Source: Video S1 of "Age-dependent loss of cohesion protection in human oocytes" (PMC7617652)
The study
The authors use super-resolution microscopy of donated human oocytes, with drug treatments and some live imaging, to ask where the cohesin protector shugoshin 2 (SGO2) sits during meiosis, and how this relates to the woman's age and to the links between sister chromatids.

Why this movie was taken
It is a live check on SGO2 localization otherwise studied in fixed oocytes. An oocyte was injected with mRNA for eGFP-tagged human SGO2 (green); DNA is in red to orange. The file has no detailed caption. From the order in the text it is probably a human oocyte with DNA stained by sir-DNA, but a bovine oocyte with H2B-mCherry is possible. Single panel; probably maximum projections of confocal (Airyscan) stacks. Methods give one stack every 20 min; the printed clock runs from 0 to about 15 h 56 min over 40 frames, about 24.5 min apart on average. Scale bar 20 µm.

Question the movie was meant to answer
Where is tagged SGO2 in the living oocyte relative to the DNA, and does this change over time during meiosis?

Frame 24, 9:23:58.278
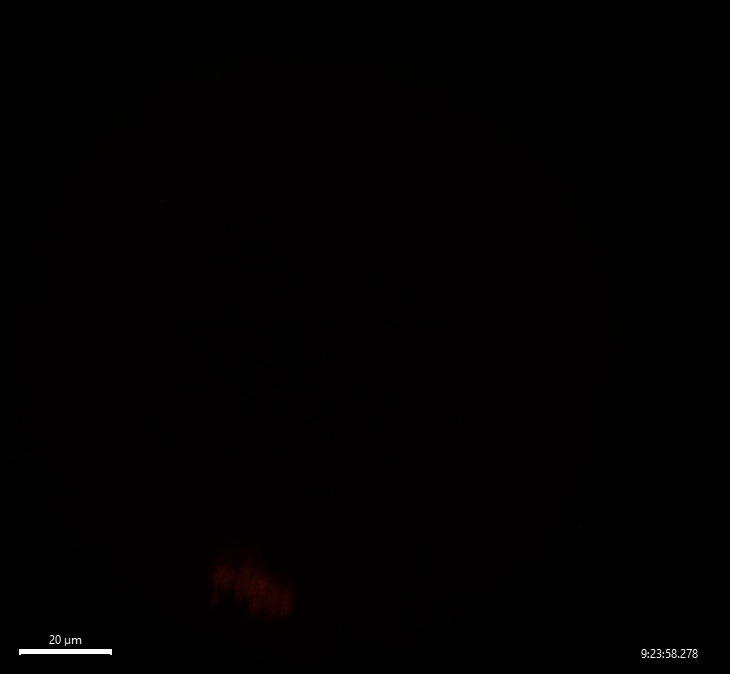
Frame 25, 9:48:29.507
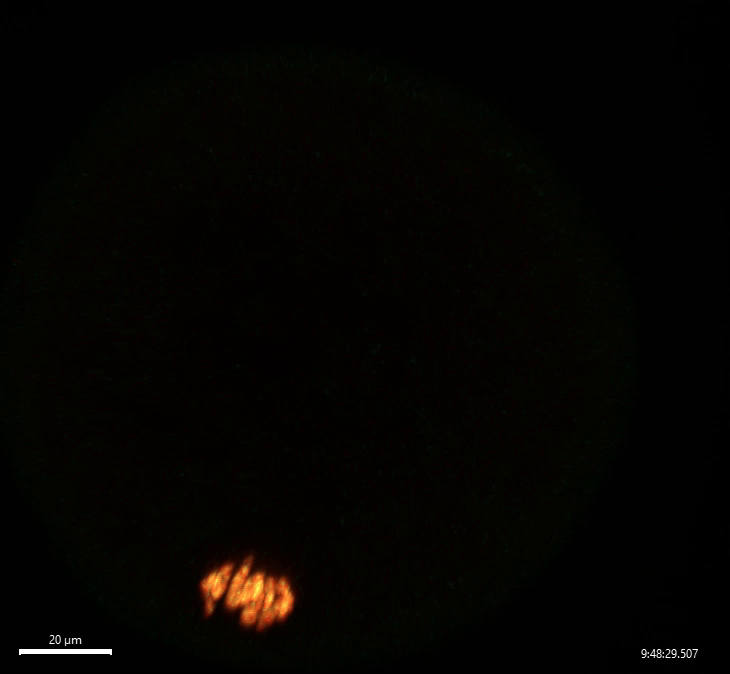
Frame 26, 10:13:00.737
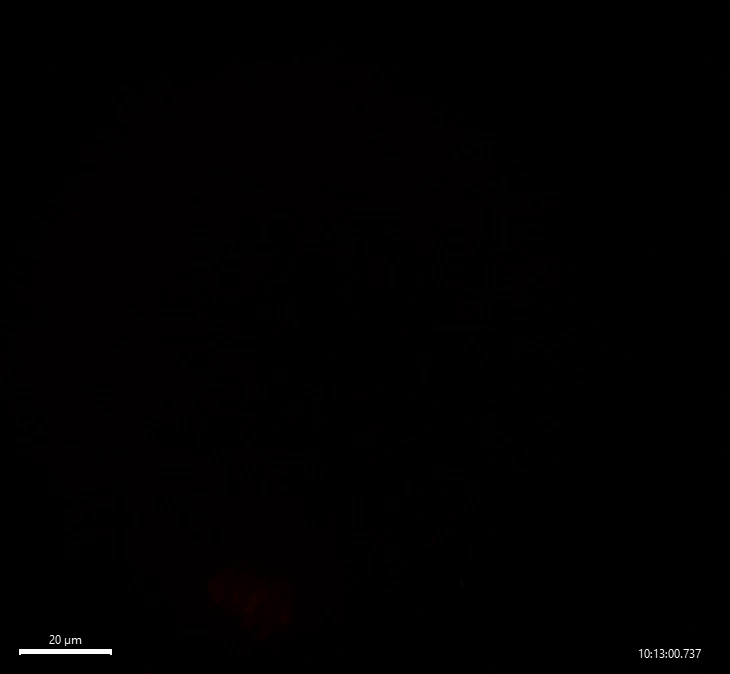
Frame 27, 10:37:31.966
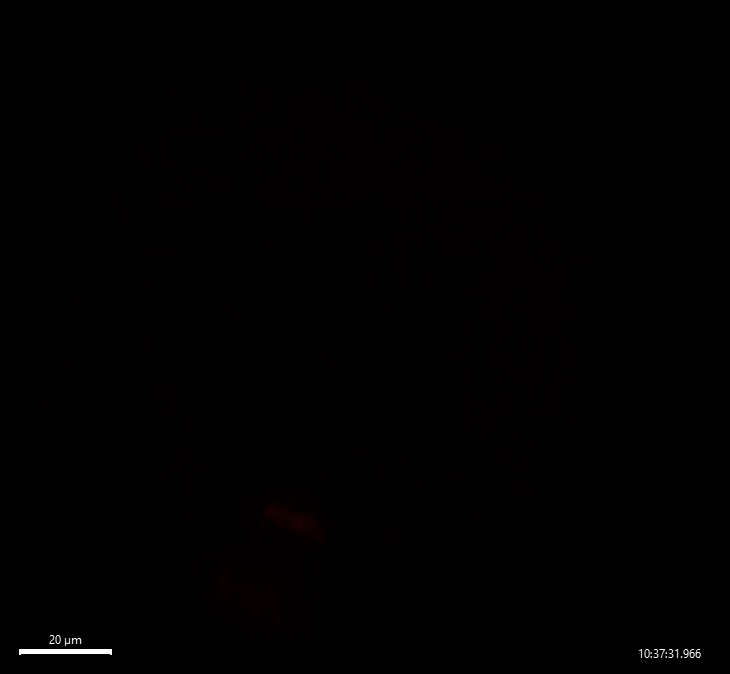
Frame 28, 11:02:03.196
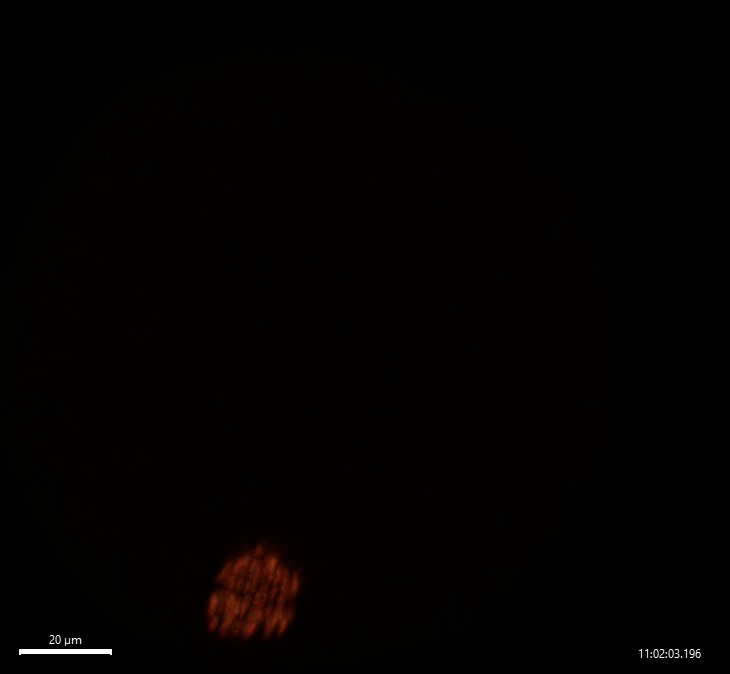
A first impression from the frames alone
Each half of the early anaphase array is as deep as the whole plate had been. At 9:48 complete rods, probably bivalents, are about 8–10 µm long. At 11:02 two tiers lie end to end, each again about 8–10 µm deep and still about 20 µm wide, with only a thin seam between them. Homologues that simply let go should each give a tier nearer half the bivalent length. Either the arms are drawn out strongly as they part (sticky or late-resolving arm links, or drag), or the stack recorded the same plate twice during a jump. The notes read this as ordinary early anaphase and do not address the doubling. By 11:26 the inner set is only about 12 µm across, so any extension and width collapse within one interval.

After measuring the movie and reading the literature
Deep early-anaphase halves are most likely trailing chromosome arms
In one frame of one cow egg, each half of the separating chromosomes is about as deep as the whole group had been, which is roughly what long end-attached chromosomes trailing their arms should give and is not evidence of unusual stretching.

This rests on one frame of one anaphase in one oocyte, and the test that would settle it, tracing single half-bivalents from a marked centromere through the z-slices, cannot be run on a projected movie.

Homologous chromosomes travel to metaphase I as joined pairs and part at anaphase I. The first reader saw that each parting half is as deep as the whole plate and argued that it should be half. The depth is largely real. Plates in five frames average 8.0-9.8 µm, and the two tiers together span 15.7-16.2 µm. Split at the seam they are 8.7 and 8.5 µm, against 10.4 µm for frame 25. Another threshold weakens it: total area rises only 1.5-1.6 times, and full extents give 0.65-0.97. The tiers are staggered and may overlap, not rows of single 8-10 µm rods. Width stays at 18 µm and is 11 µm for the inner set in frame 29.

An exact double recording is excluded: tiers match at 0.27, the null mean, where a synthetic copy gives 0.94. A copy that moved and rotated is not excluded, because real consecutive plates beat their null in only 3 of 5 pairs. Frame 27 adds caution: a plate-like blob plus a bar 18-19 µm away comes before the closer tiers of frame 28. A jump, codec remnant or misplaced frame is possible, so no rate of collapse should be drawn from these frames.

What fails is the premise of 'half'. Figure S1D labels the same shapes bovine. Cattle autosomes are acrocentric, with about 1.6 chiasmata per pair by conversion from the cow map. A pair joined part-way along its arms spans less than two chromosome lengths, while each released homologue trails a whole one. A simple model without stretch gives ratios of 0.78-1.21, and 0.95 for single chiasmata, bracketing the measured 0.8-1.0. This is inference: cattle crossovers are sparse mid-chromosome, chiasmata here are unseen, and I could not show that the tiers hold matching homologues.

Extra stretching or sticky links are neither shown nor needed. Video S2 has no anaphase. The source stills skip this stage, and Figure 7 only draws it. Nearly touching trailing arms in early anaphase I are known in crane-fly spermatocytes. What remains new is a rough ratio in a single cow oocyte.

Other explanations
Real arm stretching added to that geometry (about 10%). For: rods look finer by eye in frame 28. Against: lateral spacing does not differ (3.4 against 3.1 µm); no rod lengths; geometry alone covers the ratio.
Same plate recorded twice in frame 28 (about 8%). For: frame 27's plate-like blob plus second bar. Against: tier-to-tier match 0.27, at the null mean 0.28; an unrotated synthetic double scores 0.94, so an exact copy is excluded. A moved and rotated plate is NOT excluded: with rotation allowed, tiers score 0.34 against nulls 0.30-0.38, but true consecutive plates beat their flip null in only 3 of 5 pairs, so that test has little power. The argument against is mainly that true anaphase follows on a similar axis.
Late anaphase foreshortened by tilt (about 4%). Against: long in-plane rods, width 18 µm against 11-13 µm later.

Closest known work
PMC10435969 (opened in part), nearest: crane-fly spermatocytes, trailing-arm telomeres 0.48-2.5 µm apart in very early to early anaphase I, joined by tethers. Same: arm tips nearly touch at the midzone. Differs: insect male, EM, no tier/bivalent ratio in the passages read. What is left as new: only a rough 0.8-1.0 depth ratio in one cow oocyte frame.
PMC5457479 (opened in part): mouse; SGO2 mutants kept on arms hinder chiasma resolution, bivalents stretched in metaphase in related conditions; wild-type Sgol2 mRNA had little effect, which argues against an overexpression cause.
PMC5923192, PMC5125268 (opened in part): cattle chromosomes and crossover maps; no imaging.
PMC4500572 (opened in part): fixed bovine anaphase I; no lengths in the passages.
PMC13192740: word search only, no match; abstract on anaphase I lagging in juvenile mice.

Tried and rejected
Automatic rod lengths: about 3 µm at every stage, no use. Column segments between dips: 6.5 (frame 28) against 8.4 µm (frame 25), but the 25 window was capped near 10.5 µm and crosses tiers in 28, so not used. Autocorrelation peak of 0.12 along the rod axis at 8.4 µm: not special, off-axis maximum is 0.13. Left-right-flipped tiers matched better (0.39) than true ones (0.27), so neither homologue mirroring nor repetition was detected; the homologue pairing of the tiers is therefore inferred. Frame 27 as codec ghost of 26: best match 0.75 off zero against 0.64 at zero, undecided. Swap of frames 27 and 28: separations would run about 10, 19, 28 µm, but 27's lower blob still looks like a plate, undecided.

